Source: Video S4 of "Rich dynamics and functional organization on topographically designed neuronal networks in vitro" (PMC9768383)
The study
The authors grow primary cortical neurons from rat embryos on PDMS discs that are flat (controls) or carry a 70 µm relief shaped as parallel tracks or as randomly placed squares, and record spontaneous activity over about two weeks in culture.

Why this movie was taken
It shows spontaneous activity, without stimulation, in a whole 6 mm diameter culture with the squares relief (square valleys 300 or 600 µm wide) at day in vitro 7. Neurons express the calcium indicator GCaMP6s (delivered by AAV, synapsin promoter); glia are present but not labelled. Grey-scale widefield fluorescence, brighter when calcium rises; single panel, 2.5x objective, single cells not resolved in the analysis. The clock runs from 1.00 to 119.88 s, about 0.4 s between distinct frames, played at about 5x. Scale bar 0.5 mm.

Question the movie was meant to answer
When and where does spontaneous activity appear in the culture, how much of the culture does each event involve, and does it spread, and if so how?

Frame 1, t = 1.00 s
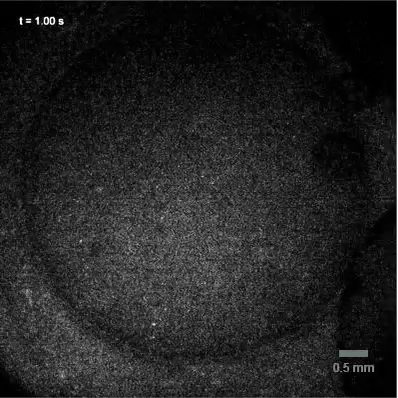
The culture is a living sheet of rat cortical neurons and unlabelled glia, one week after plating on a disc cut into square valleys and raised blocks 70 µm high. Neurons at this age have axons and young synapses. When they fire, calcium enters through voltage-gated channels and glutamate receptors, and GCaMP6s in the neurons brightens; it decays over a second or more, so it reports bursts of firing rather than single spikes. In other cortical cultures, recurrent excitation makes a few active cells recruit the rest into network bursts, which end as synapses and cells fatigue. With no stimulus, the movie tests whether activity starts here on its own, where, and whether it stays within a patch or crosses the relief to the whole disc.

At this moment the network inside the disc appears to be between bursts: its neurons give only a weak, grainy baseline. A few isolated bright points, mostly toward the lower part of the culture, are probably single neurons or small clumps with high calcium or strong expression; one frame cannot say which. Outside the rim, blurred patches of cells at the lower left are brighter than their surroundings, so neurons there may have fired recently. The smooth central brightness probably reflects illumination as much as cell density, and the squares cannot be made out in this resting signal.

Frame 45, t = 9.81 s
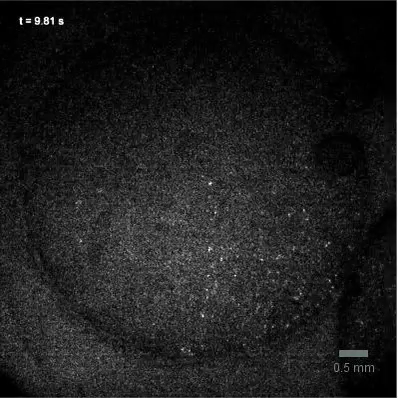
The network has left its quiet state: a burst has started inside the disc without stimulation and is travelling inward from the right margin. Outside the rim, the glow seen at the start fades over about 5 s, at the pace GCaMP6s clears, so outer neurons had probably burst just before the recording. Inside, from about 2 to 6 s, only small groups of neurons at the lower left flashed, a few at a time, without igniting a wider burst.

At about 8 s neurons near the right margin brighten together. Cells progressively nearer the middle follow, and by 9.5 s the front has come about 3 mm and thinned to a loose line near the middle of the disc, while many first responders have dimmed. The left half and top stay largely silent.

The front moves at roughly 2.6 mm/s. That is far slower than an axon conducts, so neurons are probably recruiting one another through successive synapses, each group needing time to reach threshold. The advance spans several valley widths, so the relief is not confining it to one square.

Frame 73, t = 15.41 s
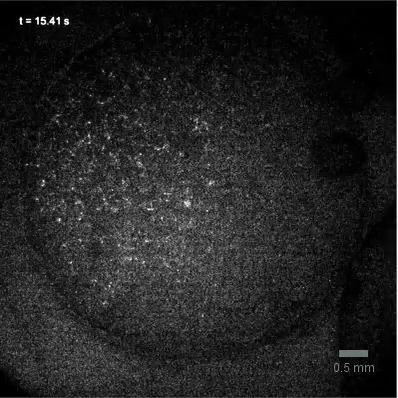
The network has produced two separate bursts, not one wave crossing the whole disc. The first advanced only to about the middle and faded by about 12.6 s, so its leading neurons probably failed to bring the next cells to threshold. Neurons beyond the lower-right rim fired together at about 10 s, nearly 2 s after those just inside, so a weak relay outward is possible, though chance timing is too.

At 13.5 s a few neurons near the lower-left margin brighten. For over a second the new burst creeps through that corner at about 1.4 mm/s, holding only some 40 cells at 14.8 s. A few cells further up the left side then join, and by 15.41 s about 250 neurons across the left and upper left are active: the front now runs at about 8 mm/s, while many lower-left starters have dimmed. Such acceleration is expected if a burst must first gather enough active cells, after which each target receives many inputs at once.

The burst starts close to where scattered cells flashed earlier, perhaps an excitable site. It fills territory the first burst left unused, with rested synapses. The lower right is silent: its synapses may still be depressed, or the front may not have arrived.

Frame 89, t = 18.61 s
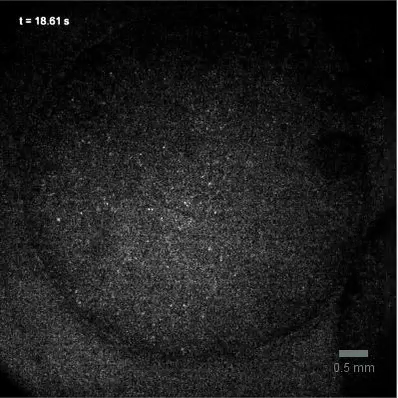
The second burst recruits most of its remaining territory within about a second, then dies out without taking the lower right. By 16.0 s neurons at the top, the centre and much of the upper right have joined, some close to the right margin. The front crosses the upper disc at about 8 mm/s but descends toward the bottom at only about 2 mm/s, lighting the bottom margin at about 16.3 s. Dense activity above and sparse activity below probably explain the difference: fewer active inputs bring a cell to threshold more slowly. In all, about 70% of the inner neurons that ever responded took part.

The lower right hardly lit up, so the front was not merely late. Most responsive neurons there glowed in the first burst, so missing indicator cannot explain the silence, and the two bursts share few cells. Synapses still depressed from the first burst probably contribute, though sparse connections between the two territories would look similar.

Fading begins on the left and upper left, recruited early, while cells near the bottom glow longest. Firing probably ended well before the glow, as GCaMP6s decays slowly. By 18.6 s the network is near baseline, with only a few persistent points.

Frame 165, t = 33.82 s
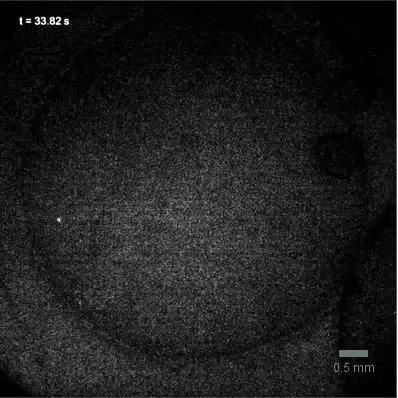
The network on the disc stays between bursts for about 15 s, while neurons outside its rim fire separately. The last glow of the second burst fades over the first few seconds. The few points I called persistent fade too, so they were probably slowly clearing calcium rather than constantly bright cells.

At 22.4 s cells outside the lower-left rim brighten, blurred probably because they lie at another height, and by about 23.3 s the activity has climbed the left side to the upper left, roughly 5 mm/s. At 24.6 s cells beyond the lower-right rim fire nearly together, the same group that fired at about 10 s. The outer cells along the bottom, between these two groups, stay dark, as does the outer upper right, so no visible route links them; two separate starts are the simpler reading. Neither group visibly recruits the disc, so connections across the rim are probably sparse, or the neurons inside are still recovering.

Inside, only isolated neurons flash. At 33.8 s one near the left margin, at the site of a point seen at 18.6 s, is bright again, with one or two faint cells below it. Spontaneous firing therefore continues, but has not yet brought neighbours to threshold.

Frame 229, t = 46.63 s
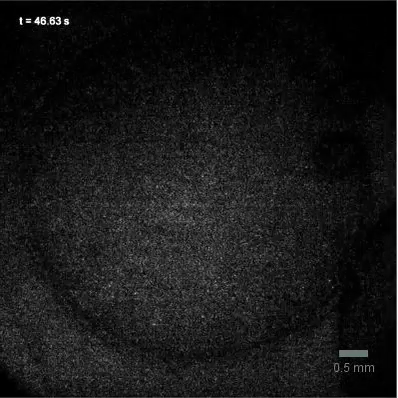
The network produces a third burst, in the lower-right territory that the second burst left silent. The neuron near the left margin dims, and a few cells further inward glow together from about 36 to 38 s, then fade without recruiting a wider area. A few cells along the bottom margin and lower left brighten at about 40 s. The burst itself starts at the right margin at about 40.9 s, and by about 42.3 s it has moved inward to near the middle of the disc, at roughly 2.3 mm/s, again fitting synaptic relay. Most cells have dimmed by 44.4 s, and only faint points remain now.

This repeats the first burst: it starts in the same place, moves the same way, stops at about the same line, and most of its cells are the same. The lower right therefore behaves as a community of its own, able to fire again after some 33 s.

Most of the left has rested about 25 s and still does not join, just as it stayed silent in the first burst. Weak or sparse coupling between the two territories is a likely reason; the left may also need longer than 25 s to recover, so depression is not excluded.

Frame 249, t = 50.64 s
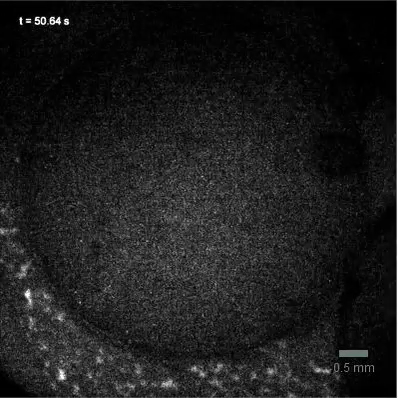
The neurons outside the rim fire a burst of their own while the disc stays between bursts. They are quiet at 49.2 s. From 49.8 s patches along the bottom brighten almost together, and the lower left and left side follow by 50.3 s. The activity covers about 6 mm of the rim in some 0.5 s, more than 10 mm/s and faster than any front so far on the disc, which suggests dense or long-range connections among these outer cells. It seems to pass from the bottom up the left side, though it may have started at several sites or entered from beyond the view. The lower-right group that fired at 10 and 24.6 s does not take part, so the outer neurons are not one unit.

Inside, the remnants of the third burst fade. A neuron at the lower-left margin brightens by 47.2 s and fades, and one or two cells flicker at the lower left, without recruiting neighbours. The inner left has rested for over 30 s, yet active cells just across the rim have not visibly recruited it so far. This weakens incomplete recovery as the explanation and favours sparse connections across the rim, though a delayed response remains possible.

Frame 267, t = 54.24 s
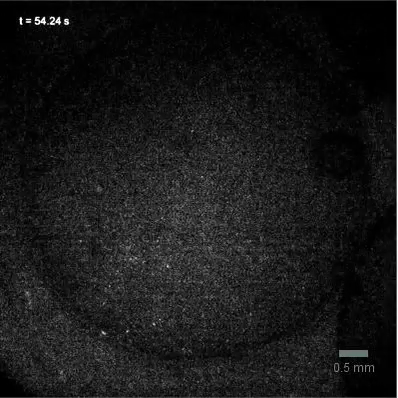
The neurons inside the disc now fire in a small, sparse cascade while the burst outside the rim dies away. A few cells at the lower left glow at 51.2 s. By 51.8 s a short row about 0.7 mm further inward has joined, and by 53.0 s isolated cells beyond it. The advance slows from about 1 to 0.5 mm/s and never becomes a dense front, so each group probably only just brings the next to threshold. By 54.2 s most of these have faded, and a few cells nearer the lower margin are bright. The row may follow a relief edge or a bundle of axons, but neither is visible.

The cascade starts about a second after the nearby outer cells fired, so weak input across the rim is possible; coincidence is too, since cells here also flicker alone. Many of its neurons also flashed at 2 to 6 s, when the outer cells were likewise still glowing from a burst, which makes input across the rim somewhat more likely.

Outside, neurons along the right and upper right brighten nearly together at 51.7 s, over a second after the left side. The outer upper left and the lower-right group stay dark, so no continuous path is visible: the activity either passed beyond the view or started separately.

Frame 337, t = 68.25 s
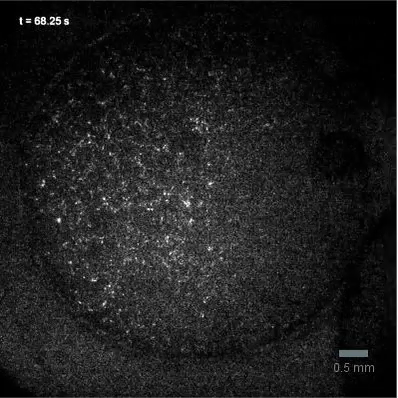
The left half of the network fires a burst as large as the second, after more than 10 s of near silence inside the disc. The lower-left cascade dies out by 56.6 s, and only a few neurons there glow near 62 to 64 s without recruiting others. At 66.9 s a small cluster at the left margin brightens. It grows for nearly a second at about 3.4 mm/s, then the front accelerates to about 8 mm/s, and by 68.25 s neurons across the left, up to the top and into the centre are active. A few cells at the lower-right margin start just as early, but they ignite nothing around them.

About nine in ten of these neurons also fired in the second burst, although that one began more than 1 mm lower on the same side. They probably form a well-connected group that can be lit from more than one site. The lower right remains mostly silent after some 26 s of rest. That fits weak coupling between the territories, but also a recovery time longer than 26 s, unless the front is still coming.

The outer left had not finished at 54.2 s: its lower-left and left cells fire again at about 56.3 s, yet the disc stays quiet, weakening the case for input across the rim.

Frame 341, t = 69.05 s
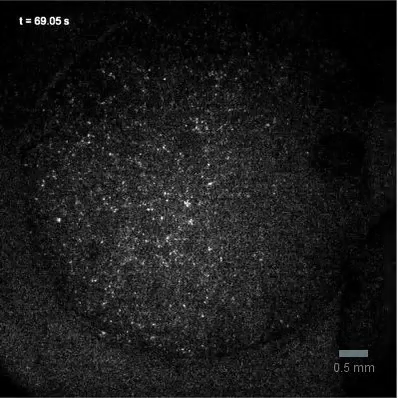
The burst on the left is still recruiting neurons at its edges while its earliest territory begins to fade. Cells along the bottom margin brighten at about 68.3 to 68.4 s, and a group in the upper right at about the same time, a few of them close to the right margin. By 69.05 s isolated neurons in the lower right have joined, 0.7 mm or more past the previous edge. The front descends at about 3 mm/s, less than half its pace across the upper disc, again consistent with relay among fewer active cells.

Many left and upper-left neurons are already dimming, but a central cluster and one left-margin neuron stay bright. The second burst also reached the bottom late and descended more slowly than it crossed the top, so the same connections probably guide both, despite their different starting points.

The front had indeed not finished at 68.25 s. Yet it thins to scattered cells as it enters the lower right, and most neurons there remain silent, which still favours weak coupling between the territories or neurons not yet recovered.

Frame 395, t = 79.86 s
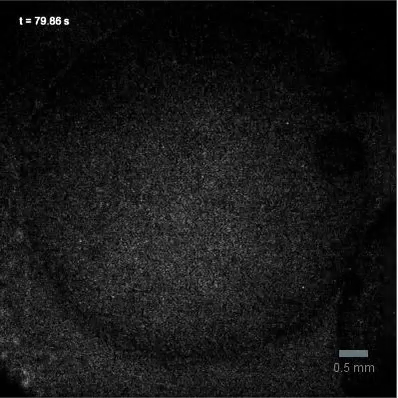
The left-hand burst burns out without taking the lower right, and activity then reappears among the neurons outside the rim. Most left and upper-left cells have dimmed by 70.85 s. The central cluster and a few others glow longer, and the disc is near baseline by 74.45 s. Most lower-right neurons never join, so the thinning front was its true end there.

At about 75.5 s the group beyond the lower-right rim fires, all within half a second. The right of the disc stayed quiet for several seconds in between, so a relay from the left burst is unlikely. These cells are fading when outer cells at the far lower left brighten at 78.2 s, and the activity runs up the left side within about 0.4 s.

The same two outer groups fired in the opposite order at 22.4 and 24.6 s. Both times the outer cells along the bottom between them stayed dark. Each group therefore probably starts on its own, although a link beyond the view cannot be excluded. Inside, only isolated cells flicker.

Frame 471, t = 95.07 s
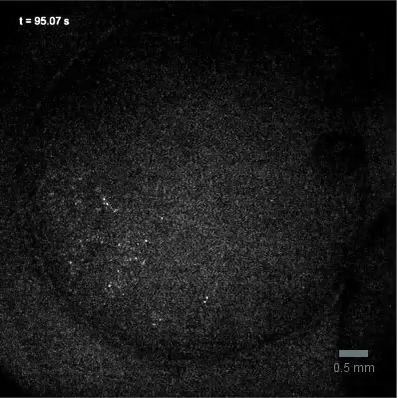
The left-hand network has begun another burst from within, after more than 12 s in which only isolated neurons fired. The outer burst has faded by 82.46 s and the cells beyond the rim stay dark afterwards, so input across the rim probably did not trigger this one.

During the pause a neuron left of centre glows at 84.86 s and fades by about 87.5 s, and a pair near the bottom flashes at 90.06 s; none visibly recruits neighbours. At 93.4 s a few neurons at the lower-left margin brighten, in the same corner where the second burst began, and most of these first responders led that burst too. This small area therefore looks like a recurrent starting site. By 95.07 s scattered cells across about 2 by 2.5 mm of the left and lower left are active, and the pair glows again.

The spread is slow, about 1.5 mm/s, and has reached some 40 cells in 1.7 s. The second burst had lit over 100 by the same stage, when the dense upper-left group ignited. That group stays silent now. It has rested 27 s, so it may not have recovered, or the sparse input may be too weak to light it.

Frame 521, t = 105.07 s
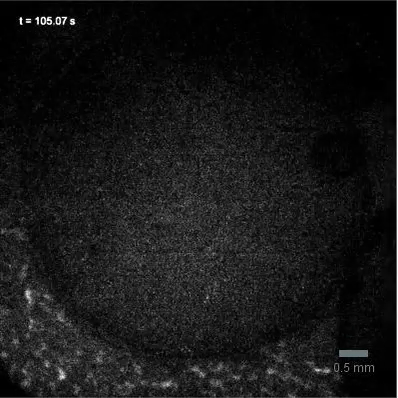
The burst that began at the lower left keeps growing and becomes the first in this movie to carry activity from the left into the lower-right territory. By 96.67 s the early left cells have mostly dimmed, while neurons near the centre, bottom and lower right are active. By 97.3 s cells along the right margin have joined, and the activity there then fills inward. The front keeps to the lower disc at about 1.5 mm/s, again fitting synaptic relay across many valley widths. The top stays silent, and the glow is largely gone by 101.67 s.

Most of the right-hand neurons are those of the first and third bursts, but now they are lit from the bottom upward along the margin, the reverse of before. The same community can thus be entered from either side. It had mostly rested since 42 s, so recovery may set which territories a burst can enter.

Outside the rim, cells along the bottom fire together at 104.8 s, and by 105.07 s the burst has reached the lower left and is climbing the left side. A few cells just inside the bottom margin lit at 103.47 s, but whether they started this is unclear. These bottom cells last fired at 49.8 s, some 55 s ago; the outer events in between involved other groups.

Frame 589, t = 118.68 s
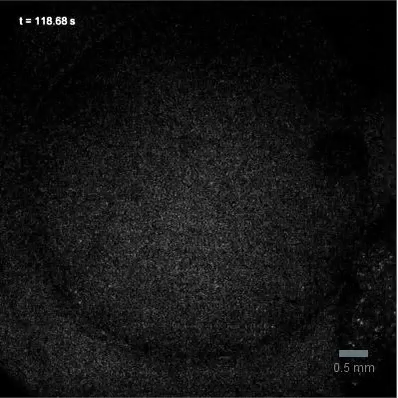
The outer network carries its burst most of the way around the rim, and the lower-left disc then answers weakly. After the bottom at 104.8 s, the left side fires at about 105.3 s, the upper left at 105.9 s, and the upper right and right between 106.2 and 106.6 s: some 15 mm in under 2 s, or about 8 mm/s. The steady order shows travel one way, from the bottom over the left and top to the right. The lower-right group, which would close the ring, stays dark.

Inside, about 40 neurons across roughly 1.5 by 2 mm of the lower left fire from 105.6 s, starting where the second and latest bursts began, and have mostly faded by 109.7 s without recruiting the centre. As near 51 s, they follow outer firing next to them by about a second, and many of the cells are the same. Weak input across the rim is therefore plausible again; the smaller outer events, limited to the far lower left or lower right, had no such sequel. These cells probably remained partly depressed from the burst that began at 93 s, limiting spread.

Only isolated inner cells flicker afterwards. Outer neurons at the far lower left fire again from about 111 s, and the group beyond the lower-right rim from 118.0 s, so the outer neurons comprise several groups that can fire separately.

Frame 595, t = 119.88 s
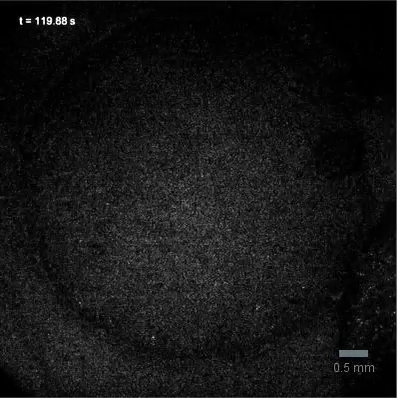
The last outer burst peaks and subsides without recruiting the disc. Neurons beyond the lower-right rim are brightest from about 118.7 to 119.1 s and clearly dimmer by 119.88 s. Their activity stays within a patch about 2 mm long, with no visible spread along the rim, so this outer group fires on its own, as it did at 24.6 and 75.5 s.

Inside, one or two neurons at the lower right brighten from about 118.9 s and another at the bottom margin glows at the end, but none recruits neighbours. Outer firing nearby may have nudged the lower-right cells, though they also resemble the isolated flashes seen throughout.

Over two minutes, the disc fired two dense bursts in the left, top and centre and two sparser ones in the lower right, with only one burst linking the lower left to the lower right. Fronts moved at about 1.5 to 3 mm/s where activity was sparse and about 8 mm/s where it was dense, over many valley widths. This fits synaptic relay, with recovery and weak coupling between communities probably setting its reach. Without a flat control here, the relief's contribution cannot be judged.

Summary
Young cortical neurons in this culture excite one another through synapses. When enough of them fire together, a burst spreads until too few rested, connected neurons remain, and GCaMP6s then fades over seconds. Without stimulation, the disc shows two main communities. The lower right fires at 8 s and again at 41 s, each time from the right margin inward to about the middle. The left, top and centre fire at 13.5 to 18.6 s, starting at the lower-left margin, and at 67 to 74 s, starting at the left margin. One sparse burst (93.4 to 101 s) starts at the lower-left margin again and travels along the lower disc into the lower right. Small lower-left cascades occur near 2 to 6, 51 to 56 and 106 to 109 s, each during or just after a wide burst outside the rim. Outer neurons fire widely just before the recording, at 50 and at 105 s, and in separate smaller groups between. Synaptic depression and sparse coupling probably limit each event, but neither was tested.

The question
The movie answers it largely. Spontaneous activity appears at irregular intervals, from a few recurring sites at the margins: right, left and lower left. Events range from single flashes (33.82 s) and sparse cascades (54.24 s), through the lower-right bursts (about 15% of responsive inner neurons), to the two large left-hand bursts (about 70%, reaching the upper right). Only the burst begun at 93.4 s (about a quarter) entered the lower right from the left; it left the top silent. None involved every region. Activity spreads as fronts at about 1.5 to 3 mm/s where sparse and about 8 mm/s where dense, over many valley widths. In other flat cultures on electrode arrays, bursts travel at 5 to 100 mm/s [PMC3403506], so the sparse fronts are slow. Faint block outlines appear only when all frames are averaged, and the first front lies on both sides of them. With no flat control here, the relief's effect on speed or on the communities is unknown.

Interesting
1. The disc divides into two communities. The two left-hand bursts share about 90% of their cells and the two right-hand bursts over 80%, but only 6 to 8% of the cells in a left-hand burst also fired in a right-hand one. I am confident of the division, not of its cause; relief, uneven plating or axon routes could each produce it. Mapping axons across the border, and comparing flat discs with the same density, would test it.

2. One lower-left corner starts activity repeatedly: at 13.5 s, at 93.4 s (11 of its 16 first cells also led the earlier burst) and in the weak response at 105.6 s. After both wide outer bursts with a visible start (50 and 105 s), lower-left cells fired within about a second; after the smaller outer events they did not. Two cases are few, so input across the rim is only plausible. Silencing the corner, or stimulating the outer cells optically, would test it.

3. Burst reach varies with recent history. The lower right stayed mostly silent when it had rested 7 s or 26 s but joined after 33 s and 56 s; the upper left stayed silent at 25 and 27 s but fired again after 52 s. Recovery over roughly 30 s would fit, and other cortical cultures respond longer and sooner after longer inactivity [PMC3240185]. The events are few and their routes differed, so confidence is low to moderate. Stimulating the left at set delays, with and without slowed vesicle recovery, would test it.

